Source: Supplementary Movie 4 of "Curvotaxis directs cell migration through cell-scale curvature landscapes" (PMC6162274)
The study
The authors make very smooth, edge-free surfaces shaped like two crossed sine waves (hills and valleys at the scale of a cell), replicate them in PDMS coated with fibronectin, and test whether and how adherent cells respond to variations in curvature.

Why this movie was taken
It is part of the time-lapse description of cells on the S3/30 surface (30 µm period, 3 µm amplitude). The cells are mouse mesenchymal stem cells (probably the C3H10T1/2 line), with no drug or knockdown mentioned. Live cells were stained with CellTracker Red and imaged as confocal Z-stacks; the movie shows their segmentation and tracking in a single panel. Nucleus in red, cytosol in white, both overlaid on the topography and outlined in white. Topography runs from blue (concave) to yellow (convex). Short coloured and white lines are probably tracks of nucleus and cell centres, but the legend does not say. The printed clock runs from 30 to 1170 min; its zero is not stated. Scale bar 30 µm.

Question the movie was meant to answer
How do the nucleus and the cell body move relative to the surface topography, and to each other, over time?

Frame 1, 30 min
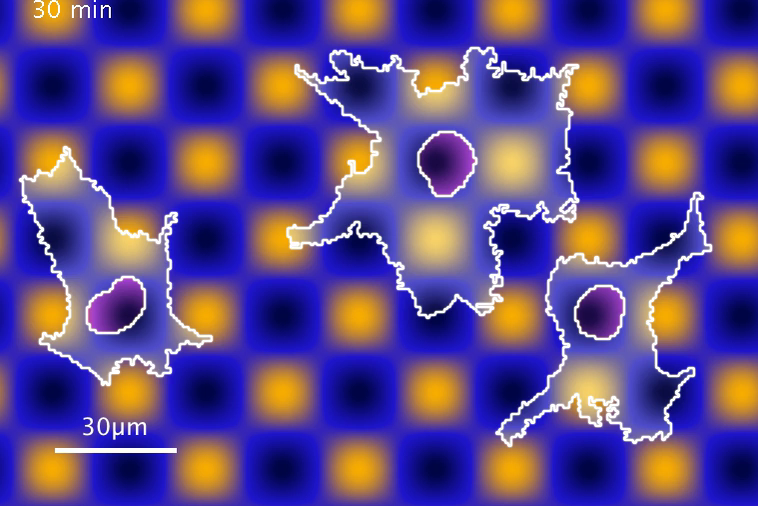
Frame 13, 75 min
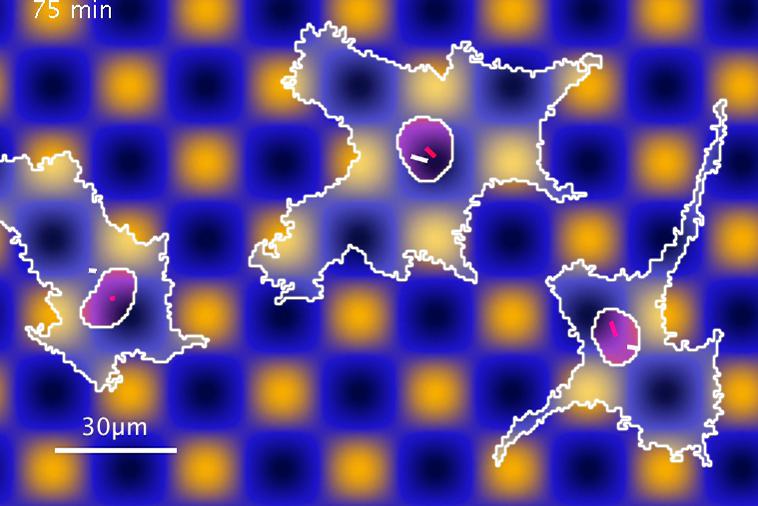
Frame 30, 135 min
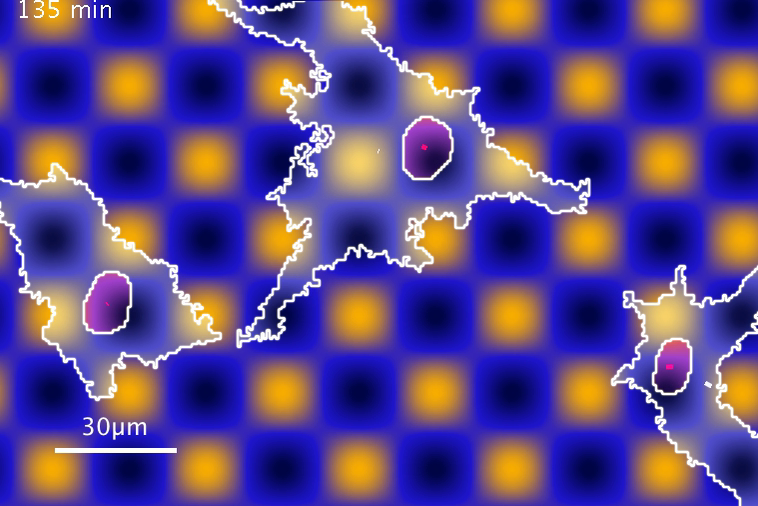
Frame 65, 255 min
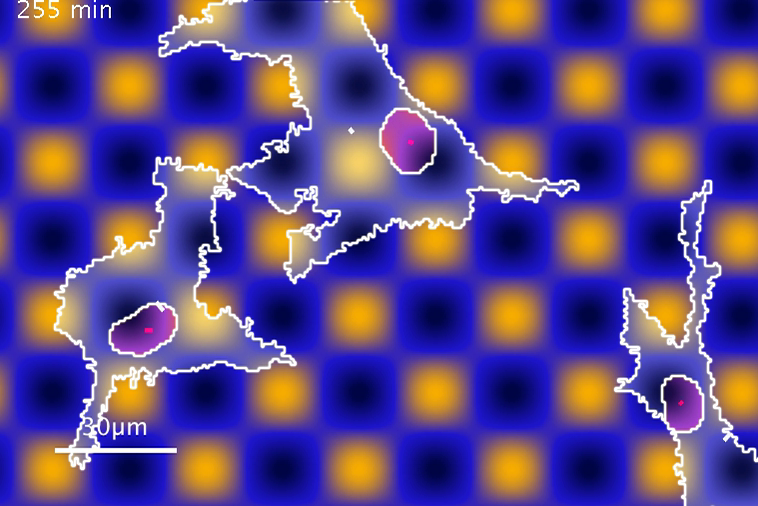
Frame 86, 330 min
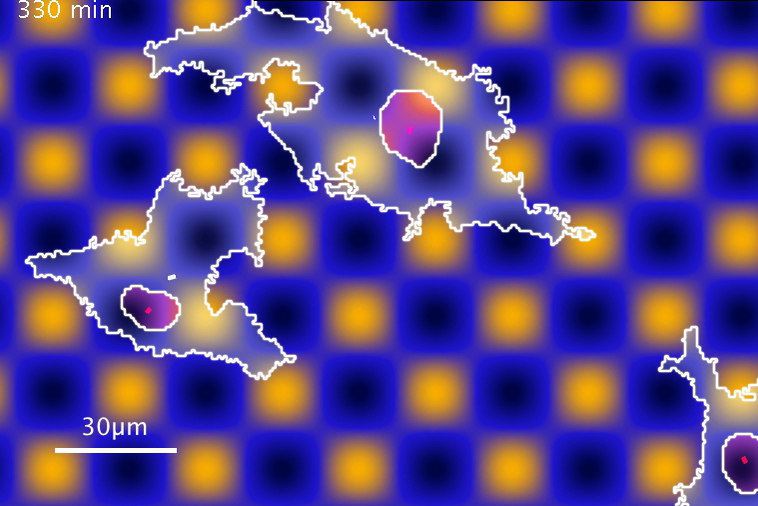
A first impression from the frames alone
The central nucleus orbits one hill through its four surrounding wells without crossing the crest. The notes treat this nucleus's moves separately. Joined together, its positions make a near-circuit of one hill. It starts in the well on the right of the hill (30 min), enters the well above (675-765 min), then the well on the left (870 min), then the well below (930-1170 min). That is about three quarters of a turn in one sense. The apparent body centre makes a tighter path near the same hill. The cell therefore moves little overall while its nucleus is relocated around a convexity. The sequence of positions is seen in the frames. The inference is that a broadly anchored cell straddling a hill can swing its nucleus along the ring of saddles and wells, with the crest as an obstacle. It would be a local, rotation-like mode of nuclear positioning, distinct from directional migration. One cell could do this by chance.

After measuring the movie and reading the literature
A cell nucleus goes part-way round one hill
Over 19 hours one cell's nucleus moved about three quarters of the way round a small hill by passing from valley to valley, but its whole cell went round with it, and chance moves between neighbouring valleys would give such a path in roughly one case in eight.

The path is real, in one cell. The central nucleus begins in the well to the right of a hill and, over 19 h, its centre winds 262 degrees round that crest, never nearer than 11 um, while ending 30 um from its start. The authors' own track of what appears to be the same cell in Movie 3 shows the same order of places, so segmentation or drift is not the cause.

Some details change. The nucleus spends about six hours near the saddle between the first two wells, passes the left well only at its edge, and later rests near another saddle. It also slips backwards at 480-495 min. By a rough mask, the cell body winds about 269 degrees round the same hill. So this looks like a cell moving slowly round a hill with its nucleus, not a nucleus swung inside a stationary cell.

Is it a special mode? The tests that could be run came out against it. The wells form a square lattice, and each step between neighbours runs along the flank of a hill. Three unbiased steps make a three-quarter circuit in 13% of simulated walks. In Movie 3, 40 turns between wells were 20 sideways, 7 straight and 13 back, close to the unbiased 20, 10 and 10; successive sideways turns had the same sense 4 times and opposite sense 4 times. One cell drew a figure of eight, rounding adjacent hills in opposite senses. Against this reading, loops look common by eye in 6 other tracks of about 22 components, right turns outnumber left 14 to 6, and this cell's forward steps outweigh its backward ones. The turn test is small and noisy, because retraced and covered segments are lost. No flat control, actin or centrosome data exist here, so mechanism is untested.

The crest is not an absolute obstacle: the neighbouring cell's nucleus stands on one at 615 min. Contact with that neighbour may have prompted the departure from the saddle; this is inference from timing.

The source paper already contains the result. It reports saltatory valley-to-valley movement, citing this movie, and Fig. 3d plots one nucleus visiting four wells round one hill in three hops without crossing it. Fig. 7 models nuclear sliding that alters a random walk. No winding is measured. A later random-walk model for T cells on grooves is the nearest other paper opened.

I therefore confirm the observation for 1 cell and find the separate rotation-like mode unsupported.

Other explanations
1. A distinct orbiting mode with an anchored cell swinging its nucleus. For: 262 deg in one sense, 30 um net displacement. Against: body winds too (1 of 1 cell), lattice walk gives this 1 time in 8, same-sense pairs 4 of 8. About 3%.
2. Contact with the left cell, lying against this cell's lower edge at about 555-660 min, prompts the departure from the saddle at 630-690 min. For: timing of 1 of 3 moves. Against: the later moves at 780-930 min follow that cell's departure, though the right-hand cell then comes close. About 20% for that single step; compatible with the main explanation.
3. The crest as a hard barrier. Against: the neighbouring cell's nucleus stands on the crest near (435,239) at 615 min, 1 crossing seen.
4. Drift, overlay or segmentation artefact. Against: the lattice stays fixed, and the authors' own track gives the same order. Under 3%.

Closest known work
PMC6162274 (opened) is the nearest: Fig. 3d shows the same three-hop near-circuit on the same surface. What is left as new is only the winding number for one more cell and the finding that its body winds too; neither changes the biology.
PMC12137650 (opened at passages): anisotropic persistent random walk of T cells on one-directional sinusoidal surfaces, citing a mechanical model that reproduces curvotaxis. Same: curvature guidance as a biased walk. Different: cell type, grooves rather than hills, no winding in the passages read.
PMC10499897 (abstract opening only): immune-like cells going round obstacles. PMC5323878 (abstract opening only): stem cells on surfaces of defined curvature. Neither opening describes a nucleus circling a hill. Searches found nothing closer.

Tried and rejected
The first segmentation lost the nucleus after 855 min and gave only 117 deg; relaxed thresholds recovered all but 870 min. Automatic following of the left cell failed from about 495 min by jumping to hill-shaped regions (heights of 1.0), so its crest position rests on images.
Automatic winding in Movie 3 was noisy and did not always agree with the loops seen by eye: green +260 deg unsmoothed but +68 smoothed, orange -79, olive +144; this cell's red track -247 smoothed. Hop sequences had the same weakness: the red track gave five hops (RRRB) where direct tracking gives three, and the navy loops were mostly lost. Angular coverage of at least 225 deg round some hill in 15 of 22 components is not net winding and some components merge two tracks, so I do not use it.

